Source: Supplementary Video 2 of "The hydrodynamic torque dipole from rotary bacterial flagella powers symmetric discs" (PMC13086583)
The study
The authors 3D-print micrometre-sized symmetric discs ("pucks"), let them settle on the bottom of a sealed glass capillary containing motile Escherichia coli, and film how bacteria and discs interact.

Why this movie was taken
It shows one puck, radius 10 µm, with four narrow radial chambers (2 µm × 2 µm) on its underside, open at the rim and closed near the centre. A bacterium can enter a chamber but cannot turn round in it. E. coli MG1655 carry GFP: only cell bodies are visible (bright rods), not flagella. The grey disc is the autofluorescent printing resin; the chambers look darker, and a dot was printed to track orientation. Fluorescence microscopy, single view; the paper describes spinning-disc confocal at 10 frames per second for such data. Real time 86 s, played ×4; no printed clock. Scale bar 20 µm. Unsure: the caption says each chamber holds one bacterium, but the supplied frames do not show this, so read occupancy from the images.

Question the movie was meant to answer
Does the puck's orientation change over time, how, and how does this relate to bacteria in its chambers?

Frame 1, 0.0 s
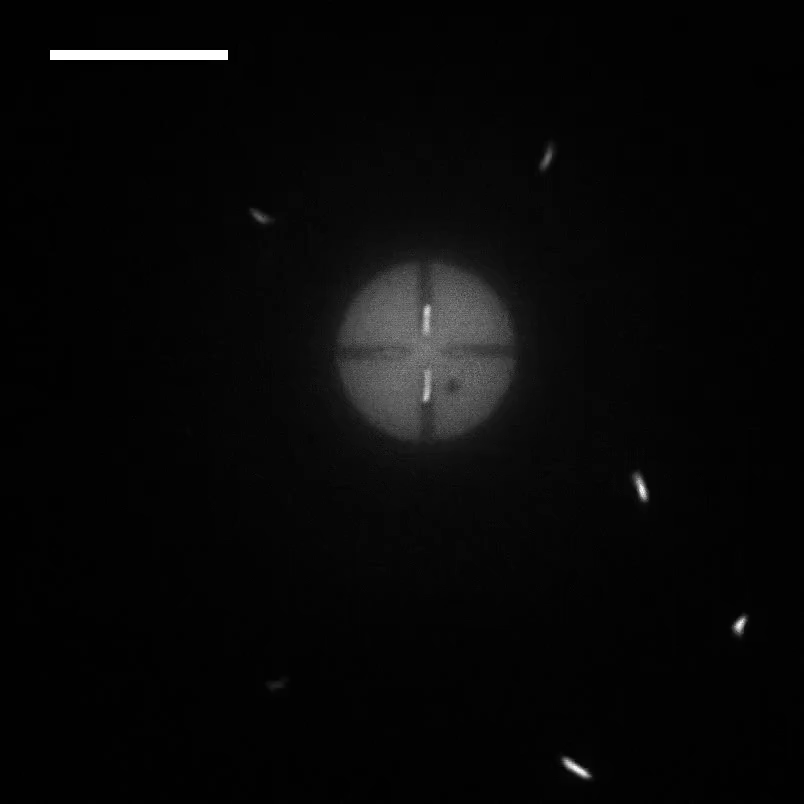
Motile E. coli turn chemical energy into motion that a passive object, the printed puck, may pick up. In E. coli generally, the proton motive force drives the flagellar motors. Helical filaments bundle behind the cell and push it forward, while the body counter-rotates so that the swimmer's net torque is zero. Tumbles normally reorient the cell, but a 2 µm chamber prevents it from turning round, so a cell that swims in head-first should keep pressing on the closed end with its unseen flagella trailing toward the rim.

Here two brightly GFP-labelled cells, each about 3.5 µm long, lie along the axes of opposite chambers with their inner ends near the closed ends, as expected after head-first entry. The other two chambers lack a bright body, but a faint rod-like outline of similar length lies at the inner end of each. These are probably two further occupants whose GFP is weak, perhaps already bleached, so occupancy may be four of four. Six free cells lie outside at various angles.

If the trapped cells push equally, their inward thrusts should largely cancel, and thrust along a radial chamber gives no torque about the centre (as noted for another printed bacterial rotor, PMC5493761). The experiment asks whether they can nevertheless turn a mirror-symmetric disc, perhaps because the oppositely rotating body and flagella exert sideways forces at different radii in the gap above the floor. One frame cannot show rotation or prove that the cells are swimming; the dot, beside one brightly occupied chamber, provides the reference.

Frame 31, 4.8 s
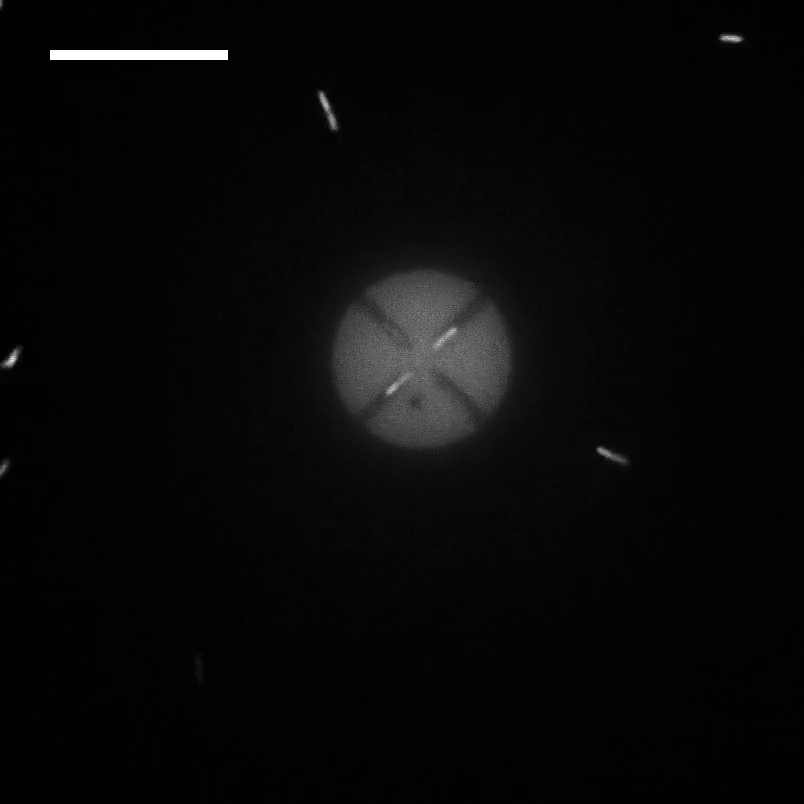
The trapped cells are probably driving a steady spin of the puck: the dot and all four chambers turn about 45° clockwise in this view, roughly 9° per second without a reversal. Thermal rotation of a disc this size should amount to only a few degrees in 5 s, and no free cell is seen striking the rim, so neither easily explains the turn. The two bright occupants stay near the closed ends of the same opposite chambers, carried round with the puck; the dim bodies in the other two chambers turn with it as well.

The disc's centre shifts only about 1 µm, consistent with inward thrusts that nearly cancel. Their torques need not cancel: if each body and its counter-rotating flagella push sideways in opposite directions at different radii, every cell would turn the puck the same way. Cells pressing off-centre on the side walls remain an alternative. Outside, free cells change position and heading within a second, showing active motility in this population.

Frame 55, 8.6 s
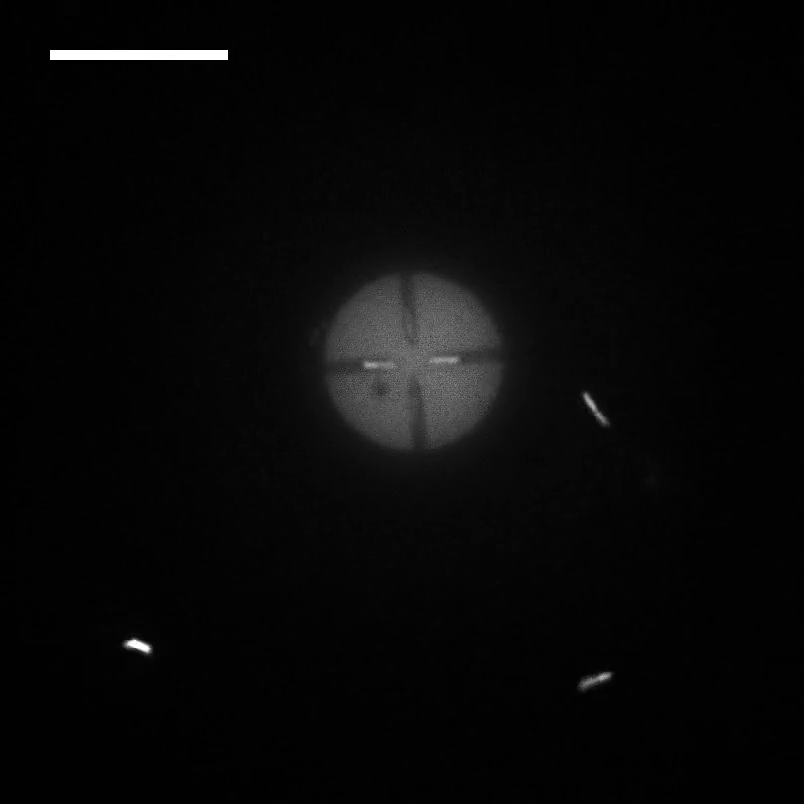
The trapped cells are probably still supplying a near-constant torque. The puck turns another 41° or so clockwise in 3.8 s (about 11° per second), in similar steps with no pause or reversal, making roughly 85° since the start. Thermal kicks would vary in sign, so sustained one-way rotation fits flagellar motors that keep running. Tumbles typically last about 0.1 s and could be missed between frames.

One free cell offers a useful check. It swims at about 12 µm per second and crosses the rim in projection near an occupied chamber's mouth at 7.4 s, then continues along a nearly straight path without entering. The spin shows no clear jump or slowing, so this passing swimmer is not its main driver, although its contact with the puck is uncertain.

Both occupants hold their distance from the centre, and the disc shifts only about 1 µm. Nearly opposing thrusts therefore coexist with persistent torque, but this does not separate counter-rotation in the gap from off-centre wall pressing.

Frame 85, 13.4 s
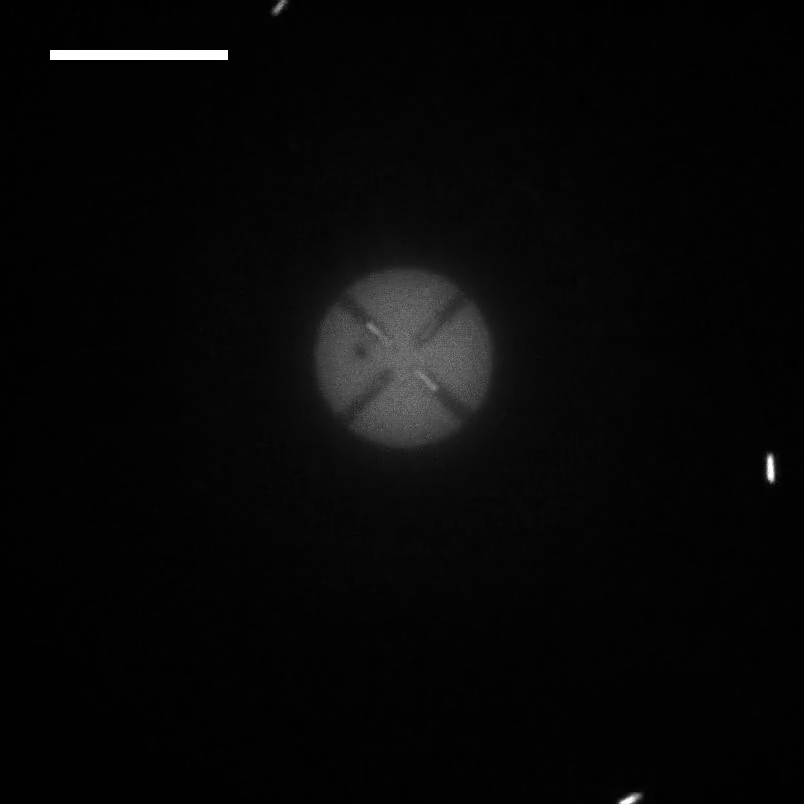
The trapped cells probably keep up their torque without outside help. At this scale viscosity stops the puck almost instantly once the drive ceases, so each step of rotation reports torque being supplied at that moment. The dot and chambers turn another 49° or so clockwise in 4.8 s (about 10° per second), making roughly 135° in total, with no pause or reversal at this sampling. From 10.2 s no visible free cell comes within about 6 µm of the rim, yet the spin continues, further weakening collisions as its cause.

As a rough estimate, this rate against water drag needs only a few pN·µm, depending on the unseen gap below the disc. In a different printed rotor, each trapped E. coli supplied about 1.3 pN·µm (PMC5493761), so a few trapped cells could plausibly supply this with sub-piconewton sideways forces acting several micrometres from the centre.

Both bright occupants stay near the closed ends. Their GFP has faded smoothly to about two fifths of its starting contrast while the disc has hardly dimmed, so bleaching, not loss of activity, best explains their fainter signal. The puck shifts just over 1 µm, so little net push accompanies the turning.

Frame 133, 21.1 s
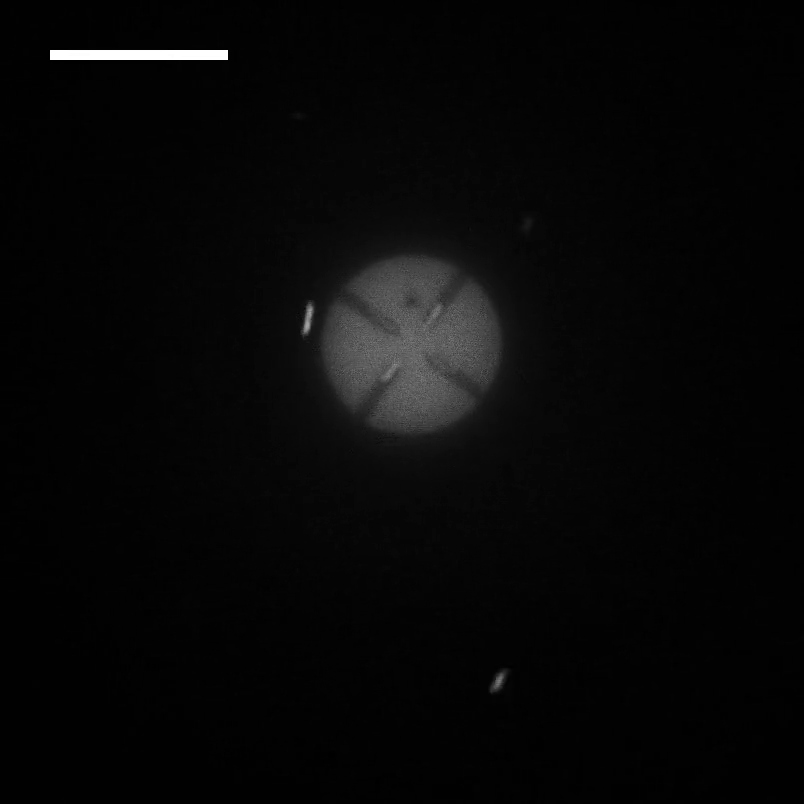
The drive behind the spin travels with the puck, as expected if it comes from the trapped cells. The dot and chambers turn another 82° or so clockwise in 7.7 s (about 11° per second), for roughly 215° in total. The puck has passed half a turn, so the two brightly occupied chambers have swapped places relative to the capillary, yet the spin has neither stopped nor reversed; a floor slope or other fixed directional bias would not readily do that. The small differences between steps are too slight to tie to motor changes.

The puck's slow drift, about 0.25 µm per second, also turns with it. Since the start the centre has moved along a curve, heading roughly toward the puck's dot-side bright occupant throughout, as if the opposite occupant pushed inward slightly harder. A steady flow would keep its direction in the capillary, so the residual thrust also seems to come from cells in the chambers. The occupants keep their places near the closed ends. At 21.1 s a free swimmer lies about 1 to 2 µm outside the rim, roughly along it, but the steady rotation predates its approach.

All E. coli share one flagellar handedness, so counter-rotation predicts torques of the same sign from every cell. Off-centre wall pressing need not, but one puck cannot decide between them.

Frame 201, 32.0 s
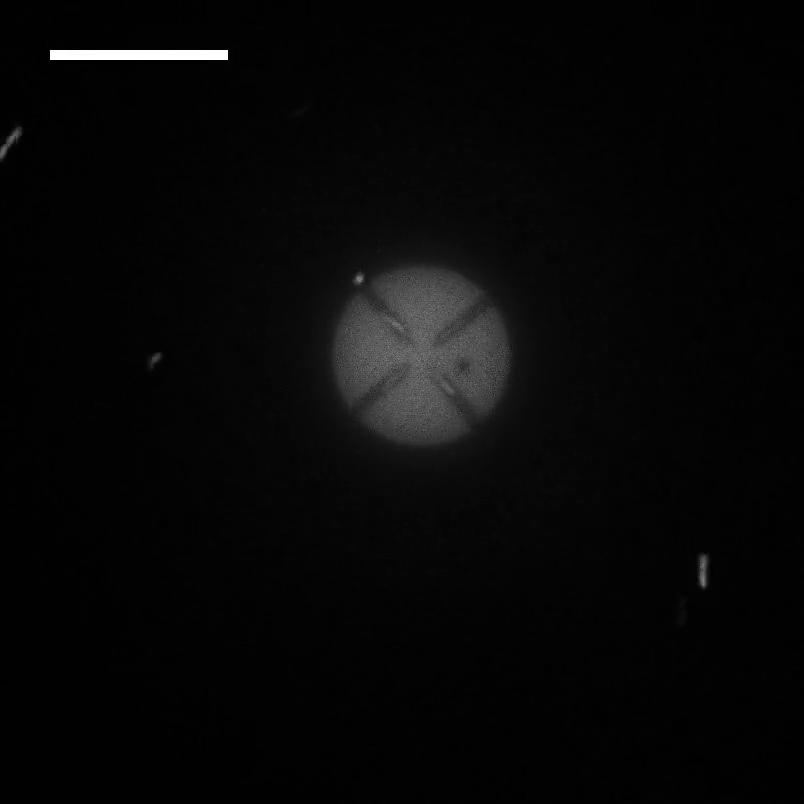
The trapped cells still turn the puck clockwise, by another 105° or so in 10.9 s, which brings the total to about 320°. The drive is not perfectly constant, however: the rate falls from roughly 11° per second to about 8 to 9° from 26 to 27 s onward.

At that same time the occupant away from the dot loses its seat. Its body slides about 2.5 µm toward the rim between 26.5 and 28.6 s, tilting as it goes, and the chamber behind it turns dark. By about 30 s it has gone back, but settles roughly 0.7 µm farther out than before. This lasts about 3 s, too long for one ordinary tumble, so weaker thrust or a loosened bundle is more likely. It also does not turn round, as expected in so narrow a chamber. The rate stays low after it returns, so being out of place is not itself enough to explain the slowing. The puck's drift, which had pointed along this cell's inward push, dies away between about 28 and 32 s, as if that push had weakened.

The dark space it left differs from the other two chambers, whose inner ends hold a grey rod, which supports dim occupants there. At 32.0 s a free cell that had been approaching for about a second sits at the slipped cell's chamber mouth, seen nearly end-on. Whether it enters, presses on the rim or passes is not yet visible, and the slowing began before it came near.

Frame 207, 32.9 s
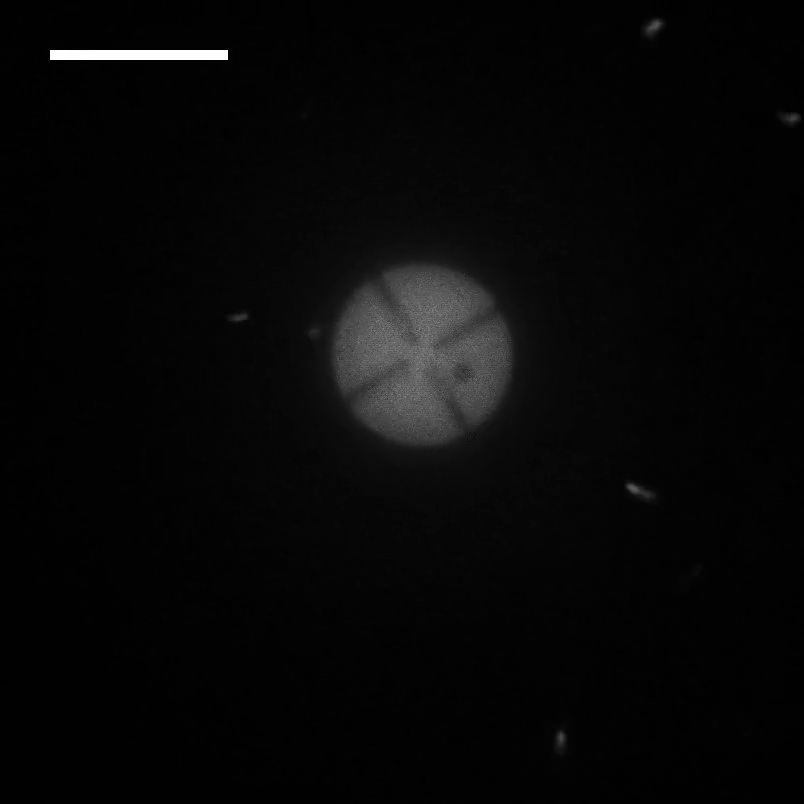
The visiting bacterium fails to enter, and the puck keeps spinning. The cell is at the mouth of the chamber at 32.0 s and dips about 1 µm inward, then slides off along the rim against the rotation. By 32.9 s it is about 2 µm clear of the disc. The resident cell's unseen flagella, which should trail toward the opening, may have helped keep it out, but a brief contact could equally end with a tumble or glancing escape.

The dot and chambers turn clockwise by roughly 8° in 0.9 s, or about 8 to 9° per second, the same as in the slower phase just before, so the visit neither stops nor reverses the spin.

Both bright occupants fade from view after 32.3 s without visibly moving outward. Because the free cells blur while the dot sharpens, this is a focus shift. The residents probably remain inside, still driving the rotation, though these last frames alone cannot confirm it.

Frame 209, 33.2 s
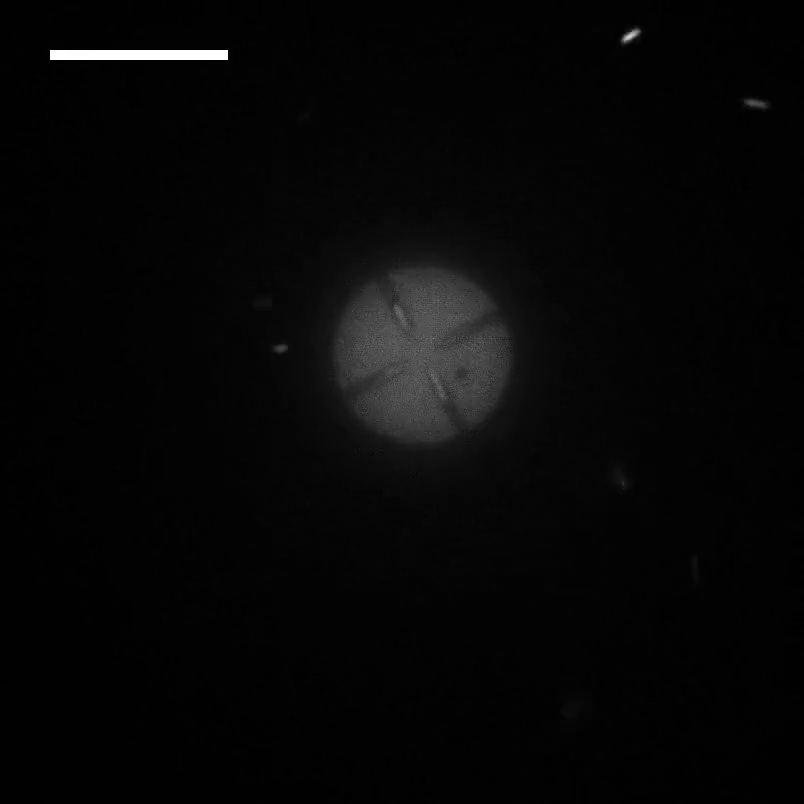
The two bright residents remained in their chambers while the focus was away, which supports the earlier inference that their disappearance was optical. Their GFP-filled bodies reappear at 33.2 s in the same opposite chambers, one still beside the dot. The dot advances only about 3° clockwise in 0.3 s, roughly the earlier rate, though so small a step cannot show whether the torque changed. The resident away from the dot appears 1 to 2 µm farther out than its partner; it may have slipped slightly, but puck tilt or uneven focus could mimic that.

In this shifted focal plane a faint rod-like signal also stands out near the closed end of a third chamber, and the fourth brightens a little relative to its walls. This fits the dim outlines seen there since the start and makes occupants in those chambers more likely, clearly for the third and less so for the fourth. Neither is the recent visitor, which swims away from the rim at roughly 13 µm per second. That rapid departure shows the visitor was still motile and did not remain attached to the puck.

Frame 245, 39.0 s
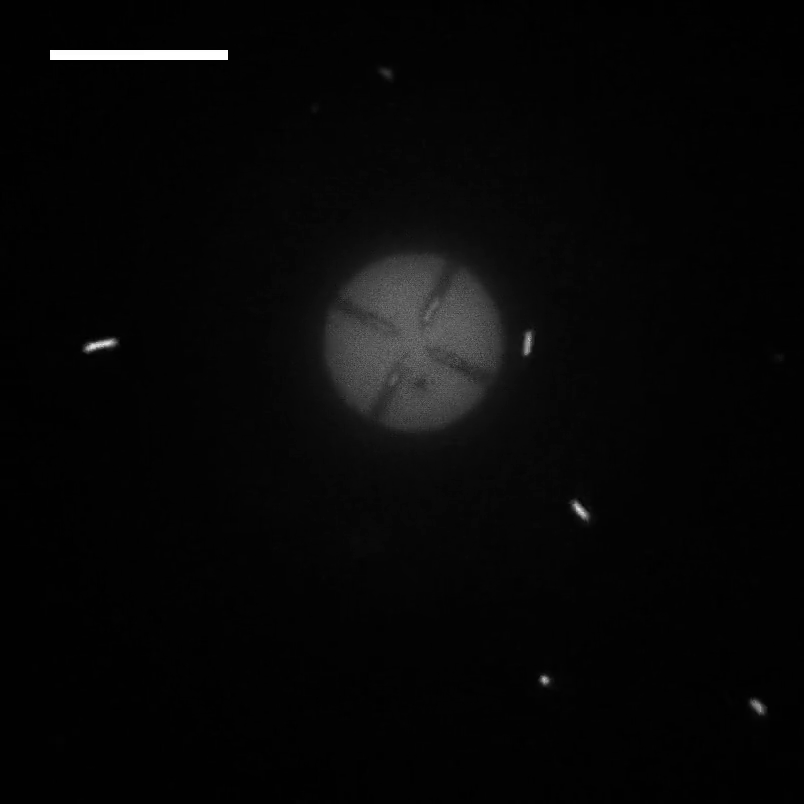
The residents probably still power the spin, which has now passed one full turn (roughly 390° in total). The puck rotates another 55° or so clockwise in 5.8 s, speeding up from about 8° to 10 and then 11° per second. The resident away from the dot lies about 1 µm farther in again by 35.2 s, as if it had pressed back toward the closed end, while the dot-side cell stays put.

Free swimmers meet the rim several times. One touches it near the dot at about 35 s and leaves within a second, and another slides along it from 37.8 to 38.8 s, past the mouth of a dimly occupied chamber, without entering. That slide runs against the spin, so it cannot explain the faster phase and may even oppose it slightly.

The puck drifts nearly 2 µm, starting up again after about 35 s and now moving with the dot trailing, a different direction relative to the puck from before the slip at 28 s. The resumed motion begins before the longer contact. It suggests that the balance among the residents' inward thrusts has changed, with those on the dot's side now pushing harder.

The faint signals in the other two chambers have returned to their earlier dim outlines with the focus, so they argue for, not against, further occupants.

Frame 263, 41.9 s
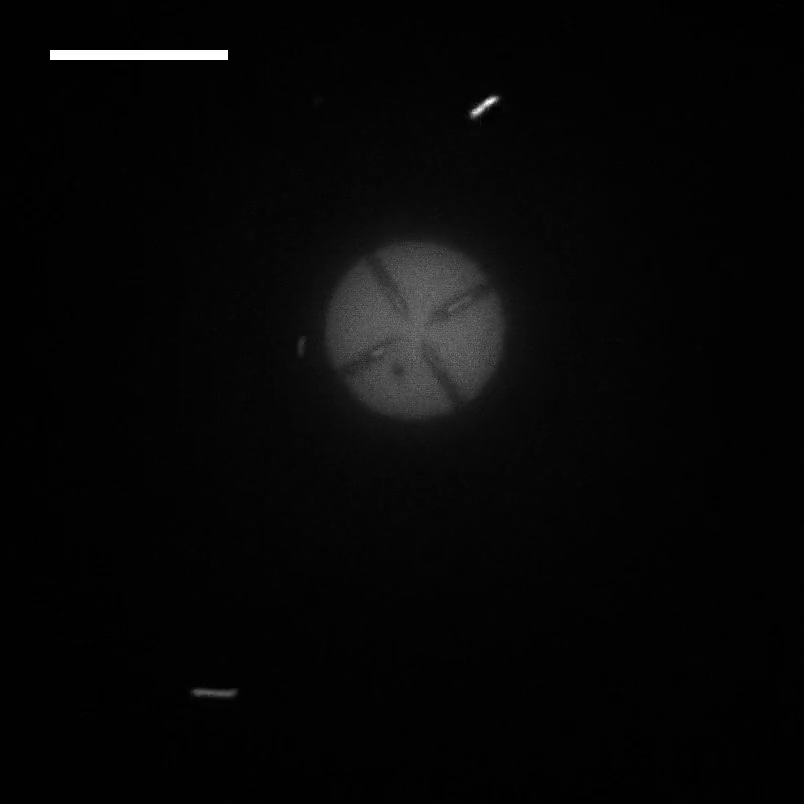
The residents probably keep supplying most of the torque: the puck turns another 32° or so clockwise in 2.9 s (about 11° per second), reaching roughly 420°. From 40 s the resident away from the dot slips out again, by nearly 2 µm at 41.9 s, while its partner stays put. The inner end of its chamber darkens as it leaves, so this is real movement and not a change of focus. The spin does not weaken as it goes, so my earlier link between outward slippage and slower turning at 28 s looks less likely. Other residents probably carry most of the torque.

A free swimmer offers another test of collisions. It heads almost straight at the disc, meets the rim at about 40.1 s, turns along it in the spin direction, passes near the mouth of a dimly occupied chamber and leaves without entering. Contact probably redirects its body rather than docking it, since entry needs alignment with a narrow opening. The rotation was already under way and outlasts this contact; any small push from it is lost within measurement error. A fainter cell near the rim also does not visibly enter.

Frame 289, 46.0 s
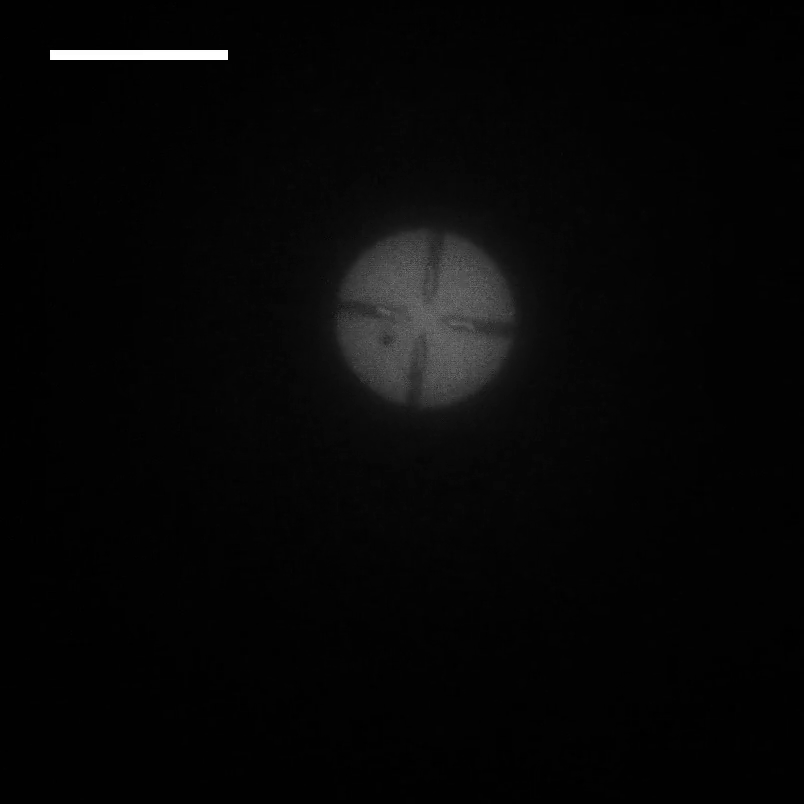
No free bacterium is near the puck at 45.4 and 46.0 s, with only its residents around the disc, yet the spin continues, giving the cleanest evidence so far that it does not need visible passing swimmers. The dot and chambers turn another 39° or so clockwise in 4.1 s (about 9 to 10° per second), reaching roughly 460°, or a little over one and a quarter turns. The faint cell near the rim moves away by 43.3 s, and the turning shows no stop or reversal after it leaves. Cells outside the focal plane could still be missed.

The resident away from the dot reaches its outermost point at about 42.7 s, then drops back nearly 2 µm in roughly a second, and is near the closed end again by 44.2 s. Its partner stays put. A slow slide outward followed by a quick return fits a cell whose thrust lapses and then resumes, though the flagella are unseen. It comes back still facing inward, as the narrow chamber requires.

The puck drifts nearly 2 µm, including while no free cell is near, so visible collisions are not required for drift either. It still moves with the dot trailing while the puck turns, so unequal inward thrusts among the residents explain the drift better than flow or thermal motion, which would not turn with it.

